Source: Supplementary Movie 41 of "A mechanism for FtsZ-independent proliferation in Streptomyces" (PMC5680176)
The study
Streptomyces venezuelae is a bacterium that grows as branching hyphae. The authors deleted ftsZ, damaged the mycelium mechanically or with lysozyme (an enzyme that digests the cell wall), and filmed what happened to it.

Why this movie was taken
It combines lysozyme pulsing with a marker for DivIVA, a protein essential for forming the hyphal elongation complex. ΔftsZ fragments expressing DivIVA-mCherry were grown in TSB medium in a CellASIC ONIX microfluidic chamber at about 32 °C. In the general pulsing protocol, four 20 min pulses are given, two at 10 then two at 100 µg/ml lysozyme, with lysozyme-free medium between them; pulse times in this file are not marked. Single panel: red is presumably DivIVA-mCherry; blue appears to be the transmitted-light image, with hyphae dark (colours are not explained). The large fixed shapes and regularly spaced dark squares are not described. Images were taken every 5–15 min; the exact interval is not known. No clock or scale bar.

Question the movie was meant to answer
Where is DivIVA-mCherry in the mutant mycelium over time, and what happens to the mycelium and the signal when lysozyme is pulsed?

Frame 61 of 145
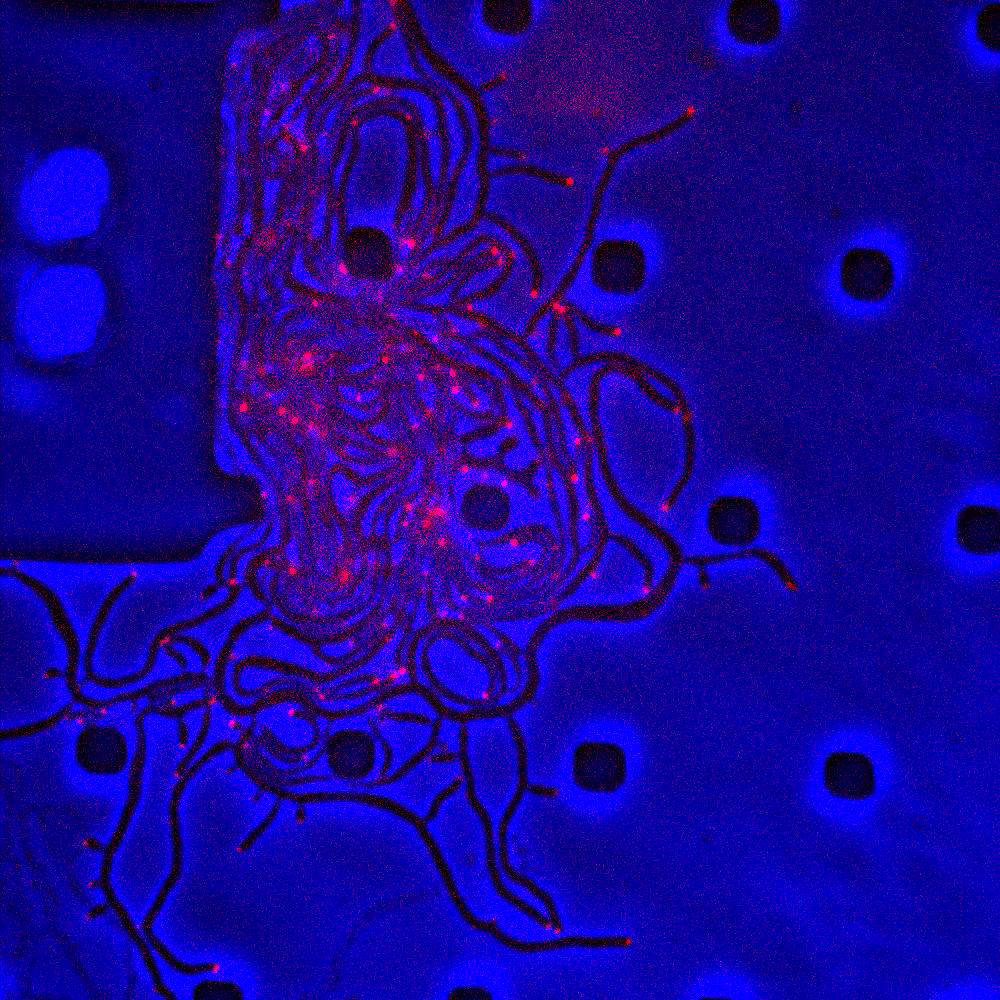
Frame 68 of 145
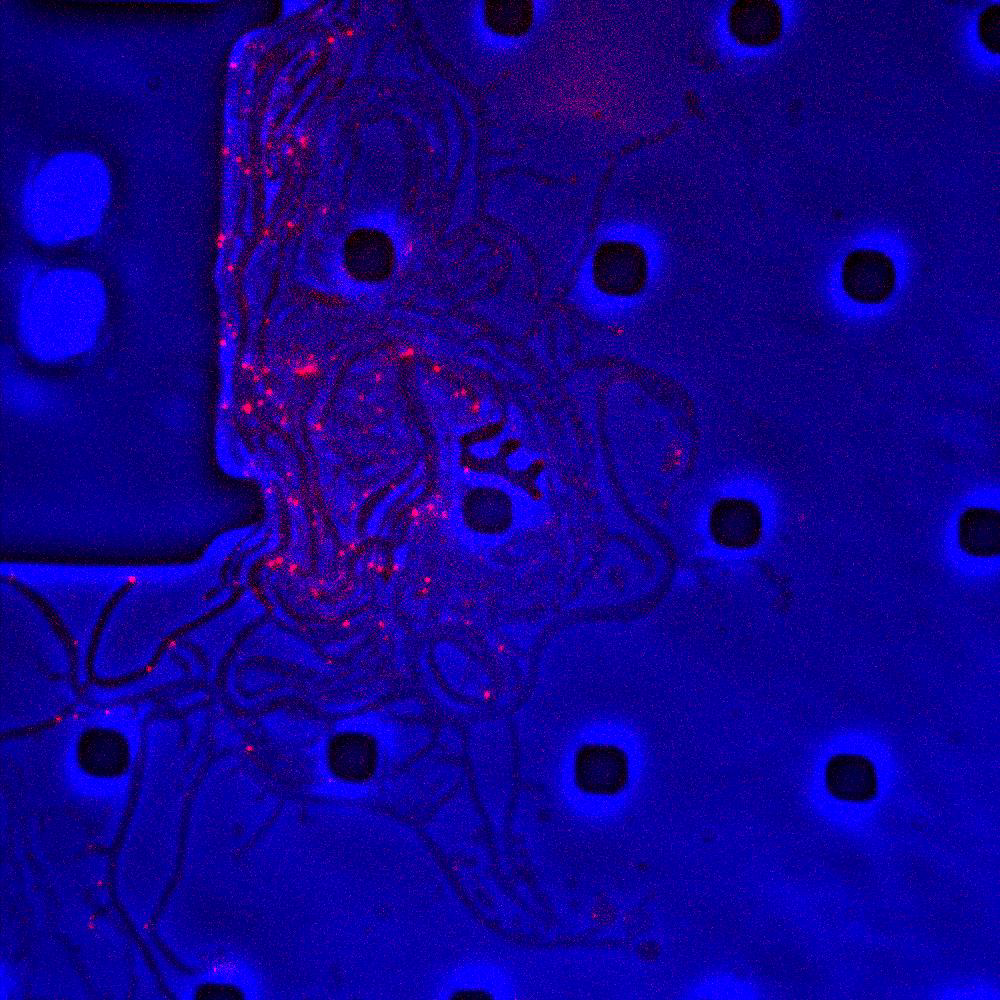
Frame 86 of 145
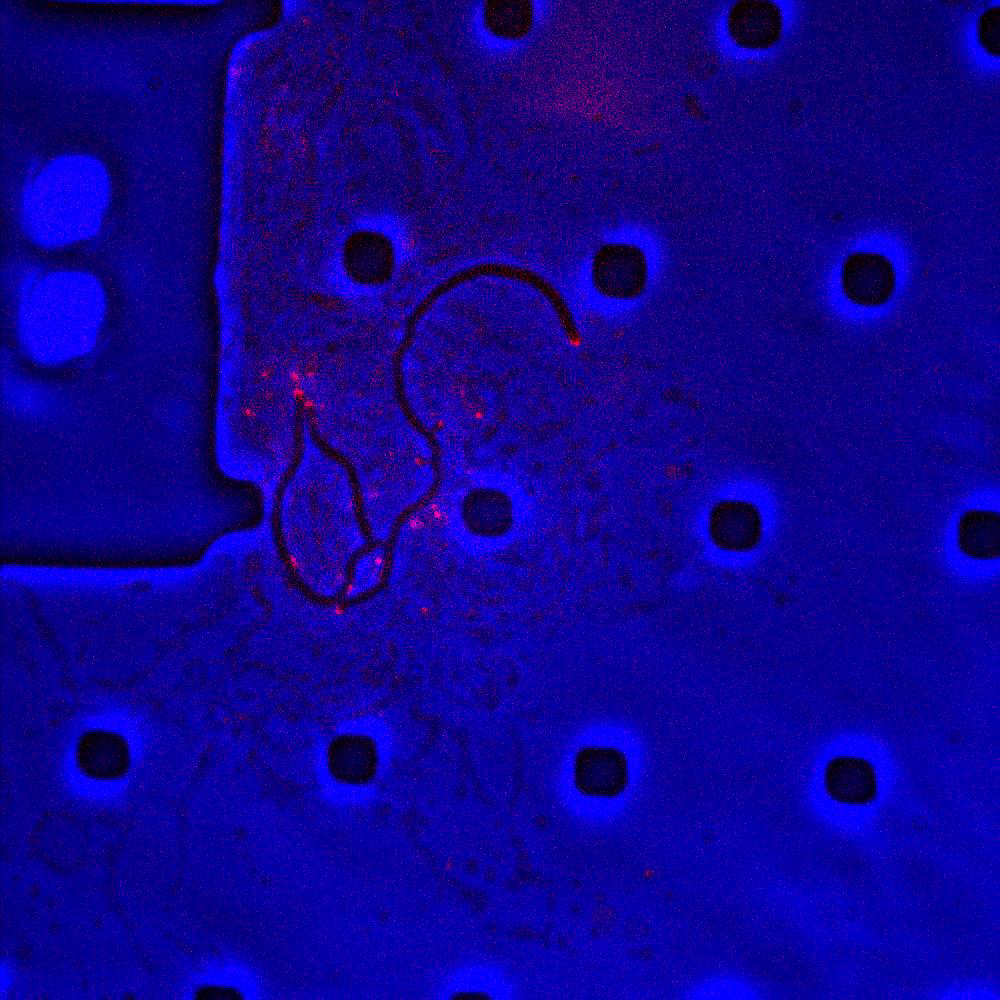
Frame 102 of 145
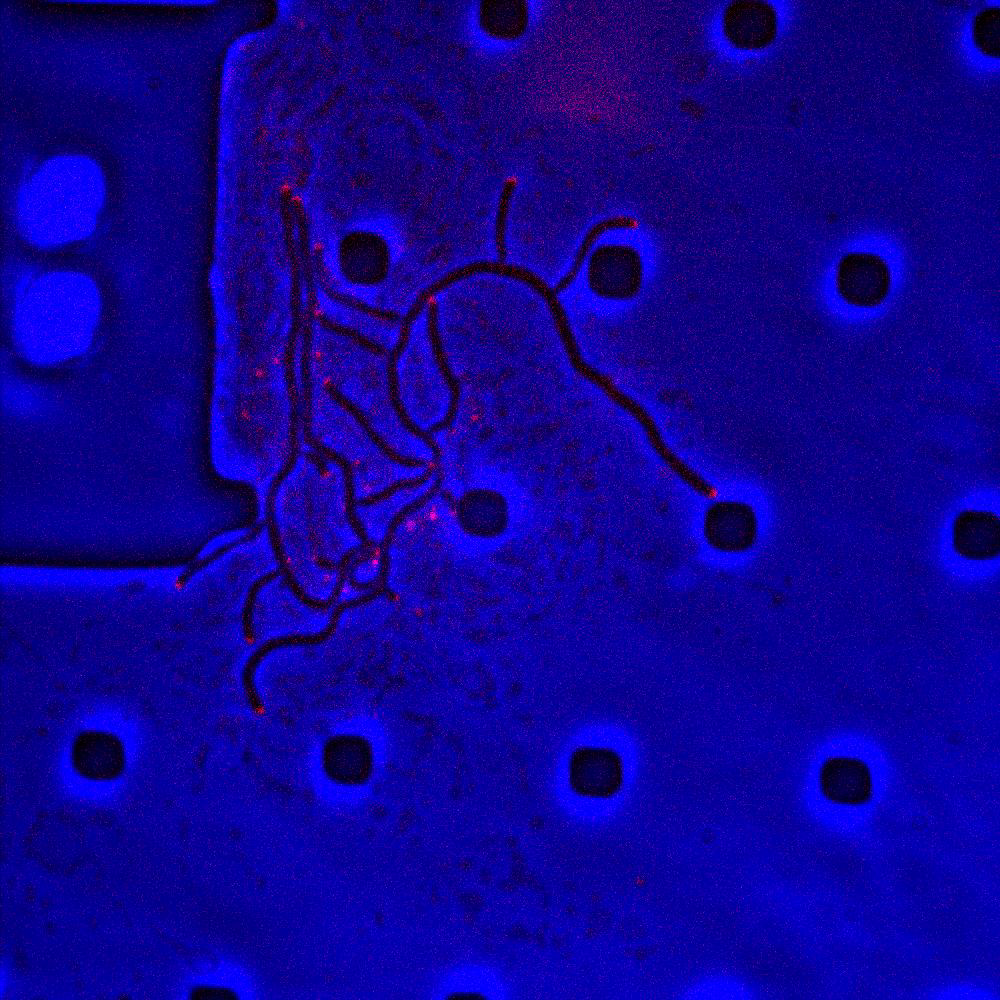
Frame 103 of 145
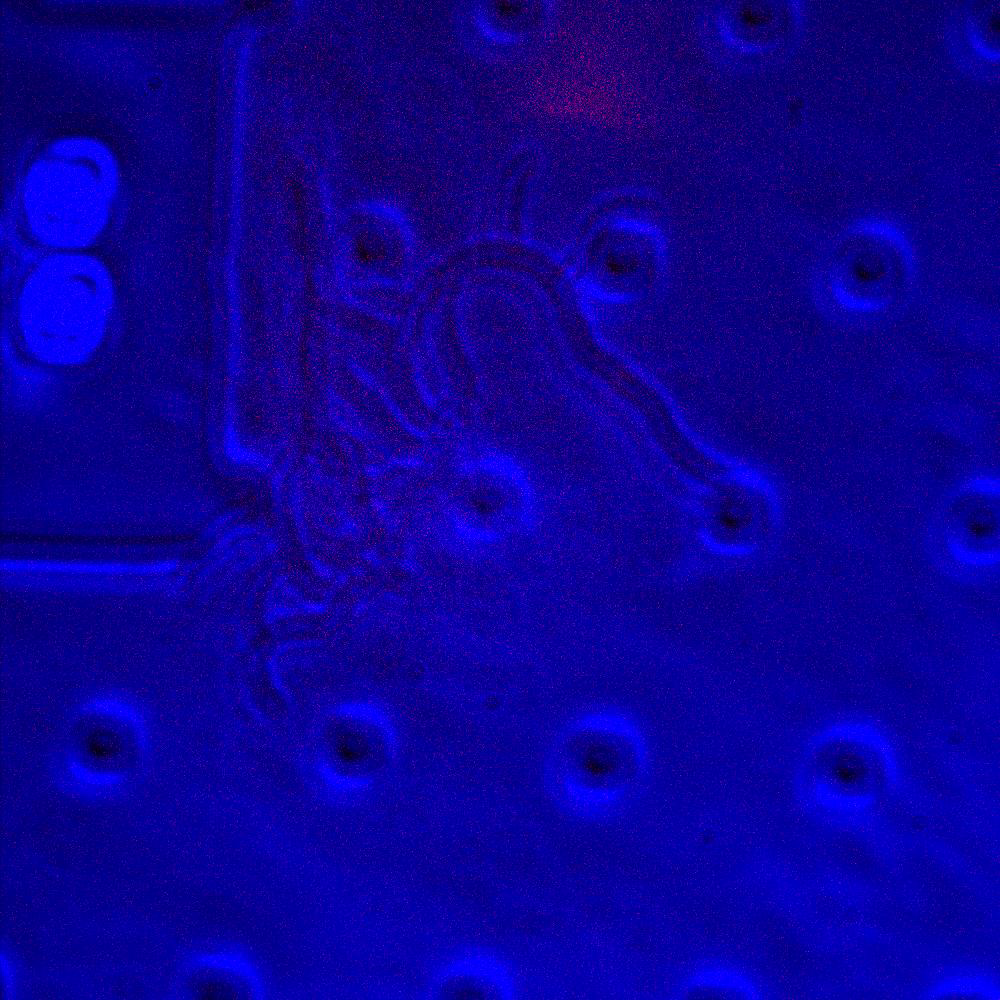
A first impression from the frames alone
DivIVA-mCherry keeps accumulating, and new foci appear on old wall, after elongation has stopped. Seen: tips that stopped growing kept or brightened their DivIVA foci. In 53-60 stalled upper tips outshone a still-growing lower tip in the same frames. After the last arrest the outer hyphae gained many foci, often at branch bases and bends, that made no branches. Established: DivIVA normally marks growing apices and branch sites. Inference: cluster assembly is uncoupled from wall synthesis, either because no new tip surface dilutes the cluster or because a stress response seeds new sites. If the signal is newly made protein, arrested hyphae still had energy, which weakens energy loss as the cause of arrest. It could also be redistribution from a cytoplasmic pool or mCherry maturation.

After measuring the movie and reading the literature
Growth marker brightens after hyphae stop growing
In one movie, all 15 readable tracked tips of a bacterial mycelium showed a brighter red DivIVA growth marker after they stopped elongating and before their region lysed, but brightness alone does not show arrest, because growing tips can be as bright elsewhere, and the cause is untested.

What cannot be tested comes first. Nothing in these files separates new protein from chromophore maturation or photophysics, and no other opened movie shows a network-wide arrest. What follows is an observation in one movie, with a proposed cause.

DivIVA marks where Streptomyces builds wall. Four regions of this mycelium stop at different times: an edge fragment with a lone hypha in the twenties, the upper network at about 52, the lower network at about 58-62, and the regrown survivor at 124. In 4 of 4 the DivIVA foci brighten afterwards, and all four later lyse or fade. All 15 readable tracked tips rise; in the last arrest 6 of 7 at least double in integrated signal.

The strongest control is within single frames. At 56 the three stalled upper tips read 198-211 and the five advancing tips 83-159; once those stop they reach 179-228 by 66. Empty-field signal and pillar sharpness stay flat through the last rise, so exposure or display scaling is an unlikely explanation.

Total signal in a fixed hyphal mask rises about 3x in the upper network, 2.4x in the right regrown unit and 1.7x in the lower network. Diffuse signal rises too, so redistribution alone does not explain it. In the fourth region the total flickers.

Several measurements oppose a simple reading. Growing tips are saturated in the first frames, two movies of growing fragments also brighten, and the lower network's total starts rising before it stops. Brightness is therefore not a marker of arrest. Continued accumulation without dilution, absorbed by clusters as a published model proposes, remains the best account at about 0.6, but it is inference.

"New foci on old wall" is only partly right: 11 of 51 outer sites had no detectable precursor, and most of those are dim. No special seeding programme is needed, and failure to branch means little because lysis followed soon.

Turgor loss is possible but weak: 6 of 15 tips retract by more than 10 px, while four barely move. It echoes the authors' remark on colonies stopping "as if turgor was lost". Energy status is unknown.

The paper reports DivIVA retained in the survivor, not this rise; Fig. 3 and the supplementary figures were not opened. DivIVA persisting at tips arrested by osmotic upshift is known. What is left is a measured, region-timed rise: a new case of a known kind.

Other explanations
1) Focus, exposure or display, 0.07. For: red flickers between frames. Against: 3 of 3 stalled tips exceed 5 of 5 advancing tips in frames 56 and 58; empty field and pillar sharpness are flat. A z-shift of individual hyphae is not excluded.

2) Redistribution alone, under 0.05. Against: diffuse signal rises too. A late fall (14.5 -> about 10 by 136-139, foci kept) could be redistribution or leakage.

3) Active stress programme seeding new sites, 0.13. For: 11 of 51 sites lack a precursor. Against: tip foci strengthen, new sites are mostly dim, and no new branches were seen (by eye) before lysis.

4) Photophysics (oxygen-dependent maturation, less bleaching, autofluorescence of dying cells), 0.15. For: diffuse rise; bright first frames that then fade. Against as sole cause: tip foci rise in step. Untested.

5) Shrinkage concentrating the signal, under 0.02: L1, L3, L4 and R1 brighten with about 2 px or less of retraction, and shrinkage does not raise a total.

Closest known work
Nearest opened: PMC10117811, a review citing Fuchino 2017 (PMC5165099, not opened). After osmotic upshift Streptomyces arrest for 2-3 h, DivIVA appears to persist at the stalled tips, and growth resumes from lateral branches, also in S. venezuelae. Same: DivIVA at stalled tips and extra lateral sites. Differs: osmotic trigger; no intensity rise is mentioned in the passages read. It also cites Hempel 2012 (not opened): high AfsK activity disassembles the apical polarisome, whereas here tip foci strengthen.

PMC3297577 (opened): model in which foci grow by absorbing cytoplasmic DivIVA and most new foci do not branch at once. Same mechanism; differs in treating growing or overexpressing hyphae.

PMC13432765 (opened): AfsK background only.

What is left as new: the measured rise of focus, diffuse and total signal after arrest, timed region by region, in one movie. Absence from print is not established, because PMC5165099 was not read.

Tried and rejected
Registration on the chamber edge was unstable and replaced by pillar centroids. Automatic tracks of weak early tips (A1/A2 before 24; G1-G4) lost their tips, so that period rests on a position-based census. Frames 103-104 were excluded. The haze failed as a late reference because a hypha grows into it; empty field was used instead. Clipping prevents true fold changes for the brightest foci. My first draft left out the brightest advancing tip (R1, 159 at frame 56), the bright early growing tips and the brightening in Movies 38 and 39; these lower the probabilities here. It also said all four regions were continuous units, which was not traced. The ten searches... covered titles and abstracts of open papers only.

